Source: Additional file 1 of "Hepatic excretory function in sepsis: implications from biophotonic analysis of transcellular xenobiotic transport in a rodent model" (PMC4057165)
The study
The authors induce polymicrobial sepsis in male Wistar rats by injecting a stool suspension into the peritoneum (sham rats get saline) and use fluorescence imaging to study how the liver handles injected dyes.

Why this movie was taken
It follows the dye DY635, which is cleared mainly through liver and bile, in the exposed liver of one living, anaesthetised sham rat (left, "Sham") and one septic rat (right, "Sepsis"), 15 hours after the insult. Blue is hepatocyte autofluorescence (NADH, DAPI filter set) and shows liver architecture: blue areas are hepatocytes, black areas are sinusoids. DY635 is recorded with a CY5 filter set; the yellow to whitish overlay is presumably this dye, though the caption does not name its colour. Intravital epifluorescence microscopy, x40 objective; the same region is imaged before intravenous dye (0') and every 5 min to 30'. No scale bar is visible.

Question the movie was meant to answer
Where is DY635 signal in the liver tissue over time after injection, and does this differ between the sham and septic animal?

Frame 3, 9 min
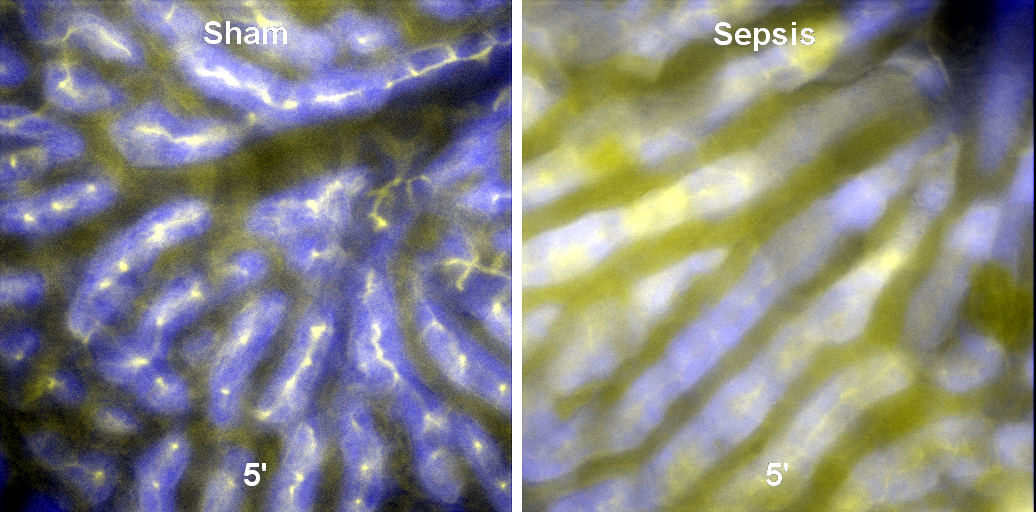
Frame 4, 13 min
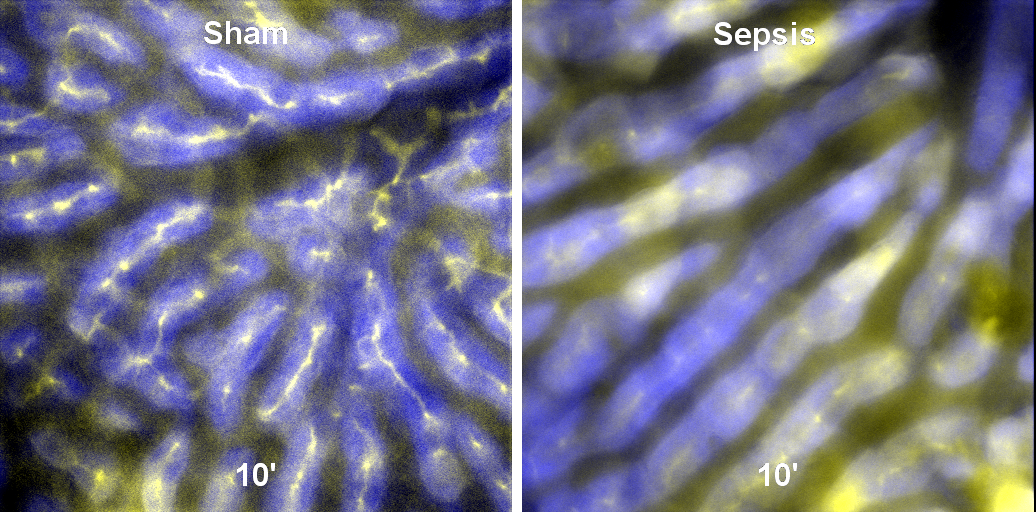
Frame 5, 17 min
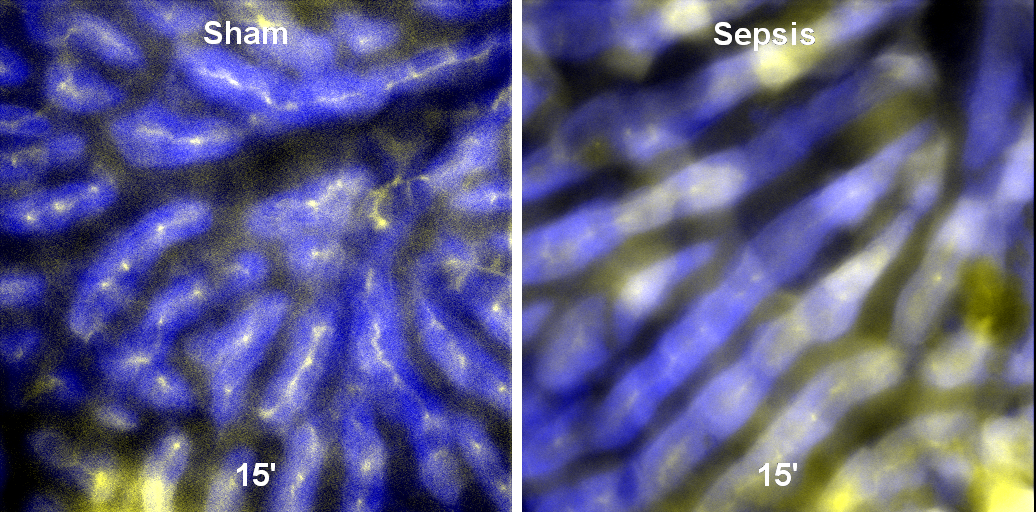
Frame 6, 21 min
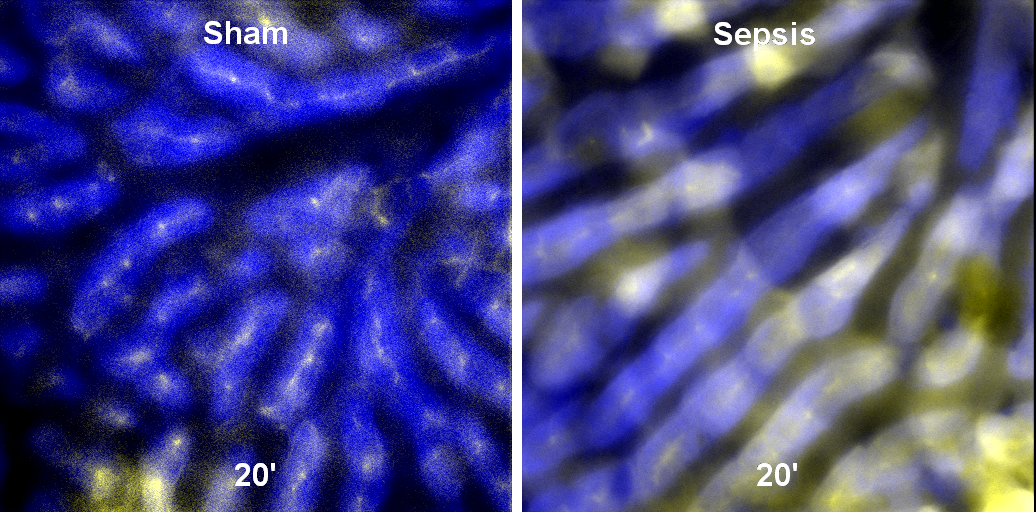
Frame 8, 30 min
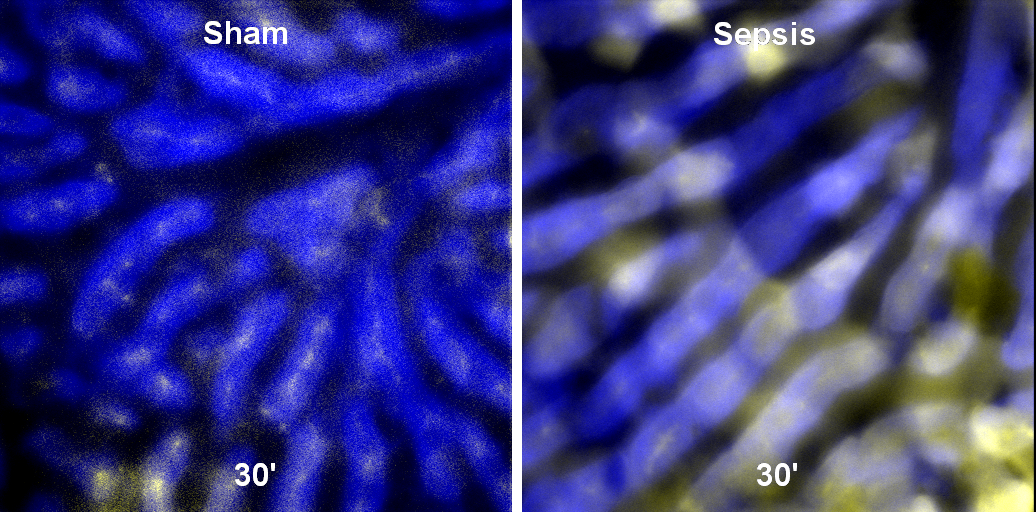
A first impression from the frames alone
A sharp, polygon-like dye boundary ignores plate and sinusoid anatomy, suggesting a second cell layer in the signal. Frames: one side loses DY635 faster than the other. The step is faint at 5' and clear from 15' to 30', and it runs straight from plate into sinusoid. Hazy patches with fairly defined edges also bridge sinusoids nearby. Earlier notes found that the step drifts with the tissue and, within the plate, matches a step in NADH. Knowledge: flowing plasma cannot hold a sharp straight edge, and deep out-of-focus cells should blur. Inference: a thin sheet of polygonal cells close to the focal plane, such as capsular mesothelium or a superficial hepatocyte layer, may hold dye over the plates. A bleached or photodamaged patch left by an earlier exposure could look similar. If an overlying layer holds dye, some apparent retention in hepatocytes and sinusoids in sepsis would belong to other cells.

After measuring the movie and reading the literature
Hidden neighbouring liver cells may create a dye edge
In one septic rat liver, a crisp dye border that seems to cut across tissue and blood channels is most simply the edge between liver cells that lose the dye quickly and cells that hold it, some probably lying just out of the focal plane.

The decisive test, a z-stack with cell markers, is not available, so which cells give the light over the sinusoids is inferred. There is one septic field and one border.

In that field a dark, angular territory emerges as DY635 fades. The first reader saw its lower-left margin as a nearly straight border that ignores anatomy, and suggested a second cell layer such as mesothelium.

The border is real. In the plate its contrast rises from 27 to 79 display units between 5' and 30', in 6 of 6 dye frames. Patches on its two sides go from 166 to 63 and from 169 to 129, so the main difference is in loss, although a small early step exists. It travels with the tissue, which excludes a mark fixed to the camera.

Its relation to anatomy is closer than described. Within the plate it lies on an NADH step present before dye, most likely a boundary between two hepatocytes. At 25' it bends, at 69, 58 and 32 degrees in three segments. Over the upper sinusoid an NADH drop near the border beats all distant windows in 5 of 7 frames, but it is offset by several pixels and only 4-19 units exactly at the border. The lower sinusoid gives mixed results. 

Elsewhere in the field, 15 of 19 strong dye steps along sinusoids have a same-direction NADH step before dye, against 36% of weak-step positions. Channel ends bias this count, and sinusoidal dye level does not follow NADH (r = 0.04). The simplest reading is that dye-holding hepatocytes just off focus bridge the channels, in a widefield microscope, when plasma holds no detectable dye after 15 minutes. Stagnant dye in non-perfused sinusoids, more frequent in sepsis, may contribute. Mesothelium is not needed but not excluded; bleaching is unlikely.

The wider pattern is patchy: 18 hand-placed patches retain 0.18 to 1.01 of their 5' signal. The paper reports averages; a different septic field in Figure 4B shows unremarked bright islands. Uneven retention of a fluorescent bile acid, with groups of bright cells, was already reported in intact rat liver (PMC4332201). The sham comparison does not show that sepsis adds to it, and why cells differ is untested.

What remains is a practical caution from one field: dye brightness over a sinusoid need not be dye in blood. A real edge, probably an ordinary cause, a new instance of known heterogeneity.

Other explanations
1. Capsular mesothelium or another non-hepatocyte sheet: about 8%. For: angular outline over sinusoids; the offset of NADH from dye in the upper sinusoid. Against: the 51-unit pre-dye NADH step within the plate, bends near plate walls, and a patch with its own retention inside the area. Not excluded: no marker, no z-stack.
2. Stagnant dye in non-perfused sinusoids: about 10% as the main source of haze here. For: Figure 2 shows non-perfused sinusoids about 28% in sepsis against 11% in sham (bars read by eye); sinusoidal haze level does not follow NADH. Against: the step continues into the plate and a pre-dye NADH drop lies close by.
3. Bleached or photodamaged patch / aperture: about 3%. A camera-fixed aperture is excluded by drift. Pre-dye to 30' NADH there is stable (149 to 146 and 159 to 174). An earlier exposure before the first frame is untested.
4. Display scaling or processing: about 4%. Frame scaling is unknown and could inflate growth in units, but global scaling cannot make a local step; saturated pixels are about 1%.

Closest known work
NEAREST: PMC4332201 (passages read). Fluorescent bile acid in intact rat liver, then sectioned: uneven brightness from cell to cell, with groups of cells retaining more; cultured cells vary too, without strong correlation with zone markers; earlier reports cited. Same: mosaic retention of an organic anion by rat hepatocytes. Different: other probe, no sepsis, no live loss over time, no apparent crossing of sinusoids. Left as new: only that such a border appears live with DY635 in one septic field and can mimic dye in sinusoids.
PMC4057165 (source, opened): same movie, average loss only.
PMC8495460 (passages read): DY-635-bearing liposomes and CDFDA retention in septic mouse liver; no such border in those passages.
PMC3496669 (passages read): the passages returned concern leucocytes on intravital microscopy, not dye borders; its abstract reports hepatocellular accumulation of xenobiotics at 15 h.
PMC7403153 (passages read): reduced Mrp2 surface availability in septic cholestasis, per title; a possible but untested cause of retention.
PMC4268698 (passages read): DY-635 uptake and clearance in mice; no such border in those passages.
PMC5316407 (term search): nothing on this point returned.

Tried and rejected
Camera-fixed aperture: rejected by drift. Single straight edge: rejected at 25' by segment fits. NADH bleaching during the movie: not seen. NADH level as predictor of sinusoidal haze: failed (r = 0.04). First NADH rank at the upper sinusoid (top 0-3%) was biased because the best of a window was compared with single points; redone with matched windows it holds in 5 of 7 frames. Border-normal NADH test: recovers the plate edge, shifted in the upper sinusoid, uninformative in the lower because it samples a plate wall. Pre-dye NADH as predictor of retention: no consistent rule; low-NADH patches e and a retain 0.18 and 0.38, but j and m retain 0.81 and 0.79. Sepsis-specific unevenness: not supported. NADH widths in dye frames were unstable and not used.

